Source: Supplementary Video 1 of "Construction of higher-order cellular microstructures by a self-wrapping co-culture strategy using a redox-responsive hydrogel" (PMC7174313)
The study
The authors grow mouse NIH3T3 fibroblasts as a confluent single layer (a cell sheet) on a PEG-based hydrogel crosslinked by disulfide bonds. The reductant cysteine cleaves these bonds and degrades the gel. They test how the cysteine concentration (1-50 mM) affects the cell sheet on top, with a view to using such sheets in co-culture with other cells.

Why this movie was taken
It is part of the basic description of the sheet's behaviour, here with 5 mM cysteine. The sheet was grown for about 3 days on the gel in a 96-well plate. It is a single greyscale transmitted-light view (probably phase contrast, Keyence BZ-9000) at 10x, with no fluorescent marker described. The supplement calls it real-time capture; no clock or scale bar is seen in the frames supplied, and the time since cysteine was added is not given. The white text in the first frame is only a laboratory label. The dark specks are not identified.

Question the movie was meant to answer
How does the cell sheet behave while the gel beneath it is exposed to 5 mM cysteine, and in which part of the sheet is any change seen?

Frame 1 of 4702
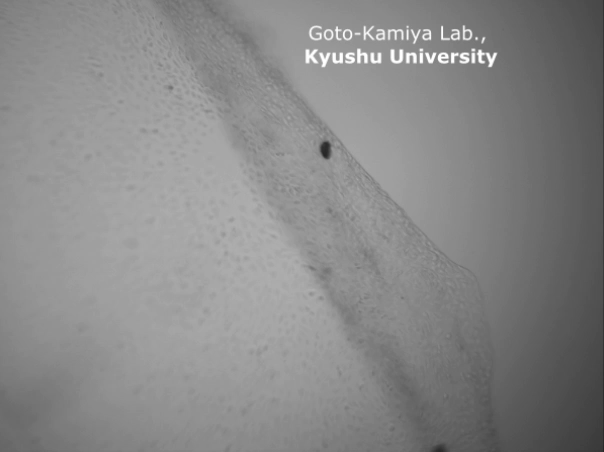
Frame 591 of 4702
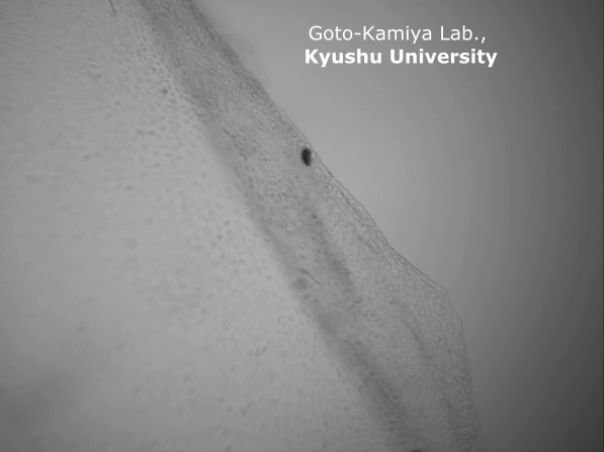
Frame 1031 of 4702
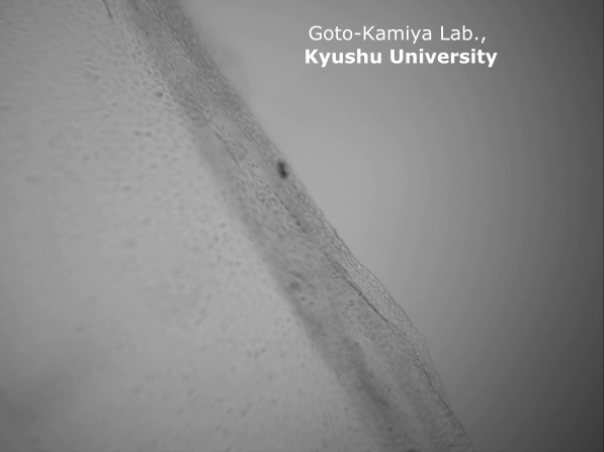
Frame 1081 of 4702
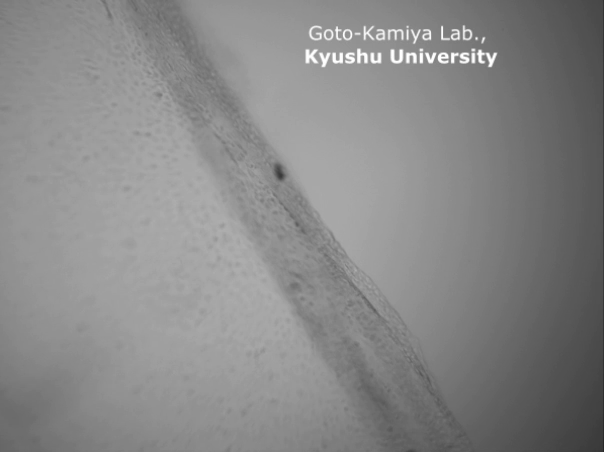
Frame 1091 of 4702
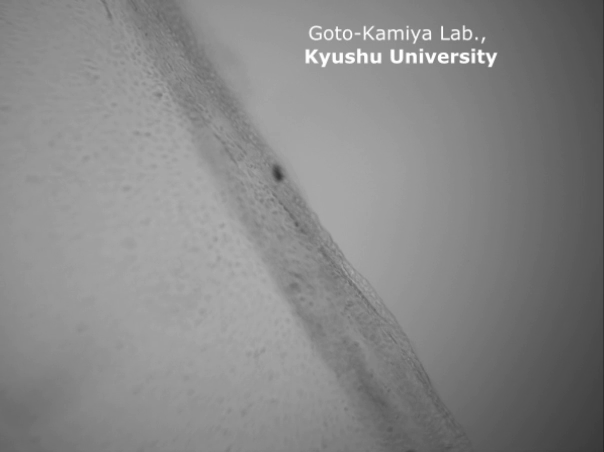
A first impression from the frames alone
The speck moves farther inward than either border of the band, which a simple turned-over flap does not explain. Seen: the speck starts on the outer border and ends at the inner border. By rough reading of the contact sheets it travels farther than the outer rim, and the rim farther than the blurred inner border. In a simple fold with the speck on the flap, the flap's free edge should travel with the speck. Here the layer carrying the speck crosses nearly the whole band while both blurred borders lag or stall. Inference: at least two tissue layers shear past each other, or tissue passes around a bend (tank-tread motion) in an S- or Z-shaped fold. The notes see overlap but do not settle the topology.

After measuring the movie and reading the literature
Speck outruns tissue borders that keep changing
In one movie, one dark speck on a peeling fibroblast sheet ends farther inward than both edges of the dark band beside it, but the lead is not steady, the outer edge does not appear to be the same tissue throughout, and the layering cannot be settled from this flat view.

One sheet, one speck and one movie underlie this report. There is no height information, no matched repeat and no second tracked marker, so the fold's topology and cause are untested.

When a fibroblast sheet is released from its gel, its edge contracts and folds. The first reader saw a dark speck travel farther inward than either border of the dark marginal band, and inferred sliding layers or tissue running round a bend.

The net ranking is seen: the speck moves 129.7 px, the apparent outer border about 105 and the blurred inner border 69-77. The history is not steady. The outer border moves more than the speck in 3 of 6 epochs and the inner in 2 of 6; the speck leads both in only 3 of 6. The outer border also does not appear to be one structure. A sharp rim forms it until about frame 1080; afterwards blurred tissue lies outside, and the line seems to continue as an internal crease. I judged that by eye.

Early tissue motion is a smooth gradient, 27 px at the rim and 1-2 px far inboard, and rim tissue moves with the sharp rim. The speck matches tissue at its distance from the edge in 6 of 7 epochs, but its immediate neighbours in only 3 of 6. Its profile narrows across the edge and widens again without reversing its tilt, which I read as tilting edge-on and back; blur and unknown shape weaken this.

Several measurements go against a purely contracting edge. Tissue near the outer border differs from the border in 4 of 6 epochs, in 3 with the sign expected of rolling and in 1 with the opposite sign. The gradient near the outer border is reversed in 3 of 7 epochs. In-focus cells and the blurred inner border differ by over 5 px in 4 of 6 epochs. A single rigid flap fails; two heights in relative motion would fit, and so would a border set by height and focus. The late velocity step is one-sided, 212 pairs against 11, so it is one step across a fold, not two velocities at one place.

Video 2 gave no clear repeat but was a weak test. The paper reports contraction, edge folding and one-sided detachment; Fig. S1B's image was not seen. Another NIH-3T3 study reports peeling, contraction, stalls and occasional folding. My favoured reading, at about 55%, is an ordinary contracting fold whose changing tilt and shifting borders exaggerate the mismatch. Layer sliding (25%) and rolling (10%) remain open and need z-stacks.

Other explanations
(a) Two overlapping layers sliding past each other (S/Z fold), about 25%. For: in-focus cells and the blurred inner border move differently in all 6 epochs, by 1.3 to 18 px (12.2 vs 22.0; 8.2 vs 9.5; 9.1 vs 7.0; 10.3 vs 1.0; 10.7 vs 19.5; 17.9 vs -0.5), with differences above 5 px in 4 of 6. In 2700-3700, 40 of 679 band patch pairs under 9 px apart differ by over 6 px, against 1 of 1132 inboard and 0-4 per epoch earlier. Against: of 236 late band pairs under 13 px apart differing by over 5 px, 212 have the slow patch outside and 11 inside. That is one step in space, not two velocities at one place. A border set by height and focus could also move relative to cells.
(b) Tank-tread rolling of tissue round the outer bend, about 10%. For: tissue near the outer border moves inward more than the border in 3 of 6 epochs, by 3.8 to 9.1 px. Against: in 2281-2681 the sign is opposite (13.2 vs 23.0); in 2 early epochs they match within 1.5 px; kymograph streaks at offset -40 run nearly parallel to the late border; no orientation reversal of the speck (weak). Border patches sit up to 12 px inboard on a steep gradient, so this measure is imperfect.
(c) Speck partly loose or standing off the tissue, about 5%. For: outside the neighbour interquartile range in 3 of 6 epochs. Against: within the distance-matched range in 6 of 7.
(d) Drift, focus or editing alone, about 5%. Against: cells far inboard move only 1-3 px in the first epoch and fixed pattern outside stays still. Focus change is nevertheless part of the border problem.

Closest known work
Nearest opened: PMC13274700 (passages). Same cell line; sheets peel from edges, contract (0.66-0.69 on plain PDMS), stall at pinned points, and about 10% roll or fold. Differs: PDMS substrate; no comparison of a marker with fold borders in the passages read. What is left as new is only the burst-like mismatch between a marker and the apparent borders, in one sheet.
PMC7174313 (source, opened): same movie; shrinkage and edge folding; no layer kinematics seen.
PMC3724772 (opened at passages): human fibroblast sheets contract strongly on release and show wrinkles and laminated overlap in sections; end-point only.
Listing only, not opened: PMC6398478 (contractile detachment of epithelium), PMC3248374 (bending of cell sheets, review), PMC3521028 (cell origami).

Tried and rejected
First speck track started wrongly, redone. Border traces at -60, +60, +110 failed in parts and were not used. The one-fold rule (flap speed = twice bend speed minus base speed) was considered but not tested: the sheet contracts strongly and the bend is not one material feature. Two-velocities-at-one-place test: late steps one-sided (212 vs 11), so not shown. Flip test: no reversal, weak. Video 2 comparison: no clear repeat, contaminated rim picks. Not run: other specks in this movie, tracking in Video 3, object tracking of rim into crease. Unhelpful searches: checks.

